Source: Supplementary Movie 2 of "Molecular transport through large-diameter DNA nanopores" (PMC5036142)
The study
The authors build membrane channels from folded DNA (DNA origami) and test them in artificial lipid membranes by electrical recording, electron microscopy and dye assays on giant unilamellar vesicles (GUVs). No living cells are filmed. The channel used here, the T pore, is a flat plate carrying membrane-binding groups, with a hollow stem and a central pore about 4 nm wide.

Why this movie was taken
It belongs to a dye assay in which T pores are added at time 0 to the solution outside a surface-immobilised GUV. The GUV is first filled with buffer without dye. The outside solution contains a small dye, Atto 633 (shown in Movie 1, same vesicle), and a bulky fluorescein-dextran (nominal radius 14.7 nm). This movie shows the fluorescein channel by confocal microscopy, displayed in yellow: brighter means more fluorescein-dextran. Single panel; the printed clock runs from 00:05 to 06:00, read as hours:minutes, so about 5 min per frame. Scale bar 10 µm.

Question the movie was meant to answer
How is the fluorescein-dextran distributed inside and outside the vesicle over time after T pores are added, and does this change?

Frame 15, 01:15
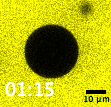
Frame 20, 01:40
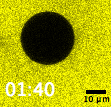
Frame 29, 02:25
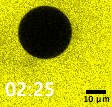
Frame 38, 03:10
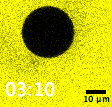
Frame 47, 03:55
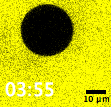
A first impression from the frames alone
Long lag, then near-complete small-dye filling within five minutes: too fast for a few 4 nm pores. Seen or recorded: the lumen stays dark for 160 min, then changes in one frame interval; Movie 1 goes from about 10% to 92% of its bath. Inference from diffusion: a 27 µm sphere holds about 1e4 µm3. Assuming a small-dye diffusion coefficient near 4e-10 m2/s and a channel 4 nm wide and about 40 nm long, one pore would need roughly 20 h per e-fold. Filling this fast would then need several hundred pores. Even an ideal pore with negligible length would require about fifty. These would have to become conductive nearly together after almost none were. Cooperative insertion is possible, but a brief wide membrane opening explains an abrupt start more simply. This would change how the dye assay is read.

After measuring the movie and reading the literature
Membrane opened suddenly, then possibly resealed
One artificial membrane bubble coated with DNA channels filled with small dye within about five minutes after 160 quiet minutes, shrank slightly in the same interval and then seemed to exchange dye far more slowly, which hints at a brief opening that resealed, although a second fast-filling bubble showed neither sign.

The vesicle is a closed lipid sphere about 27 um wide with T pores added outside. For 160 minutes it kept the small dye out (lumen/bath 0.06 to 0.10); between 02:40 and 02:45 it reached 0.92, then 0.99, in an unchanged bath. The first reader's jump is real and the diffusion estimate sound: one pore would take 5-22 h, so constant-rate filling needs about 150 to 390 pores.

That part is not new. Fig. 3e plots this jump, and Supplementary Note 4 makes the same estimate, concludes that many channels insert in concert, and rejects larger holes because dextran stays out. Abruptness alone does not favour a tear either: alpha-haemolysin, a small protein pore, gives the same lag and jump.

What could favour a tear is seen in one vesicle. Its diameter drops 2.75% in the fluorescein channel in the same interval, ten times the scatter, though only about 1% in the Atto channel, where the edge method must change. The fluorescein lumen rises from 3.0% to 8.8% of bath with matching noise; Fig. 3c shows this time as black. Afterwards lumen Atto falls smoothly to 0.845 of bath over 190 minutes, also with local normalisation. Hundreds of open pores would erase that deficit in minutes; a bleaching-plus-exchange fit gives about one pore-equivalent or less. A wide hole open just long enough for 92% Atto would admit only 3-13% dextran, so a dark dextran lumen is a weak test.

The counter-evidence is direct. Movie 5's large vesicle, the only other abrupt filler, keeps its diameter and stays at 1.010 of bath for over four hours, as lasting pores predict. So the resealing signature is 1 of 2 abrupt fillers, and 3 further vesicles fill over about five frames to ten hours. Movie 5's right vesicle drifts from above 1.1 to 0.945, so lumen readings can mislead. The dextran step may be Atto bleed-through or small fluorescent species. Bleaching was not measured independently, and no hole was imaged.

For this vesicle I put transient opening and resealing at about 45%, concerted pores (perhaps later closed) at 40%, and an optical late fall at 10%. Tearing and resealing of giant vesicles is known, and the paper itself shows DNA-pore destabilisation with shrinkage and bursting for the wheel pore. New is only the possible resealing in the showcase T-pore vesicle and the weakness of the dextran test. Bleaching the filled lumen and watching recovery would decide.

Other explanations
A. Concerted insertion of about 100-200 T pores, the authors' view, with or without later closure, clogging or loss. About 40%. For: k/k0 rises with area (Fig. 3f), resolved exponential rises in other vesicles (Supplementary Fig. 20), alpha-haemolysin jumps alike, Movie 5's large vesicle stays equilibrated. Against for this vesicle: unless pores later closed, slow exchange after filling; shrinkage.
B. Pores remain open and the late fall is optical (focus, refractive index, absorption). About 10%. For: Movie 5's right vesicle rises above 1.1 then falls to 0.945, which exchange alone does not explain, so lumen/bath values can have optical or bound-dye errors. Against: fall is smooth and survives local normalisation; Movie 5's large vesicle shows none.
C. Dilution of a sealed lumen by swelling: regain of 0.7% diameter, about 2% volume, too small for the 15% fall.
D. For the fluorescein step alone: Atto bleed-through (predicts 0.03 to about 0.09) or free fluorescein and short dextran passing real pores. Neither excluded.
E. Splice or display artefact for the Atto jump: rejected; bath constant, both channels change in the same frame, Fig. 3e plots the jump.

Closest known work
PMC5036142 (source, opened): same jump and same pore-number argument; differs in rejecting larger holes. It also shows DNA-pore membrane destabilisation with volume change for the wheel pore.
PMC4197780 (opened, passages), nearest outside paper: osmotic swell-burst; giant vesicles open a micrometre pore, lose part of their contents, shrink and reseal within 1 s. Same: open, shrink, reseal. Differs: hypotonic lysis, cycles, no DNA.
PMC5906680 (opened, passages): DNA nanopores bind, then perforate in a slow second step, cluster and remodel membranes; no vesicle resealing in the passages read.
PMC12415194 (abstract only): transient all-or-none or graded peptide leakage.
PMC6906287 (abstract only): 9 nm size-selective DNA nanopore.
Left as new: possible resealing after T-pore filling in one vesicle, and the argument that a dark dextran lumen cannot exclude a brief wide hole. Not found in 7 searches of openly licensed titles and abstracts.

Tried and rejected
Movie 2's mask on Movie 1 gave false lumen values because the movies are cropped differently; redone in a check. Movie 5 positions in a check were off-centre, so its Movie 5 ratios mixed lumen and rim, and the diameter fit in a check hit its search bound; both replaced by a check. Display scaling for the frame 33 lumen rise: rejected by noise scaling. Late dextran plateau: approximate only, estimator biased upward. Uneven illumination for the late fall: local annulus gave the same. Bleed-through: untestable, since Movie 4's low outside signal (3.3 against 170) has unknown settings. Shrinkage as a general feature of abrupt filling: rejected (0 of 1 further abrupt vesicle).

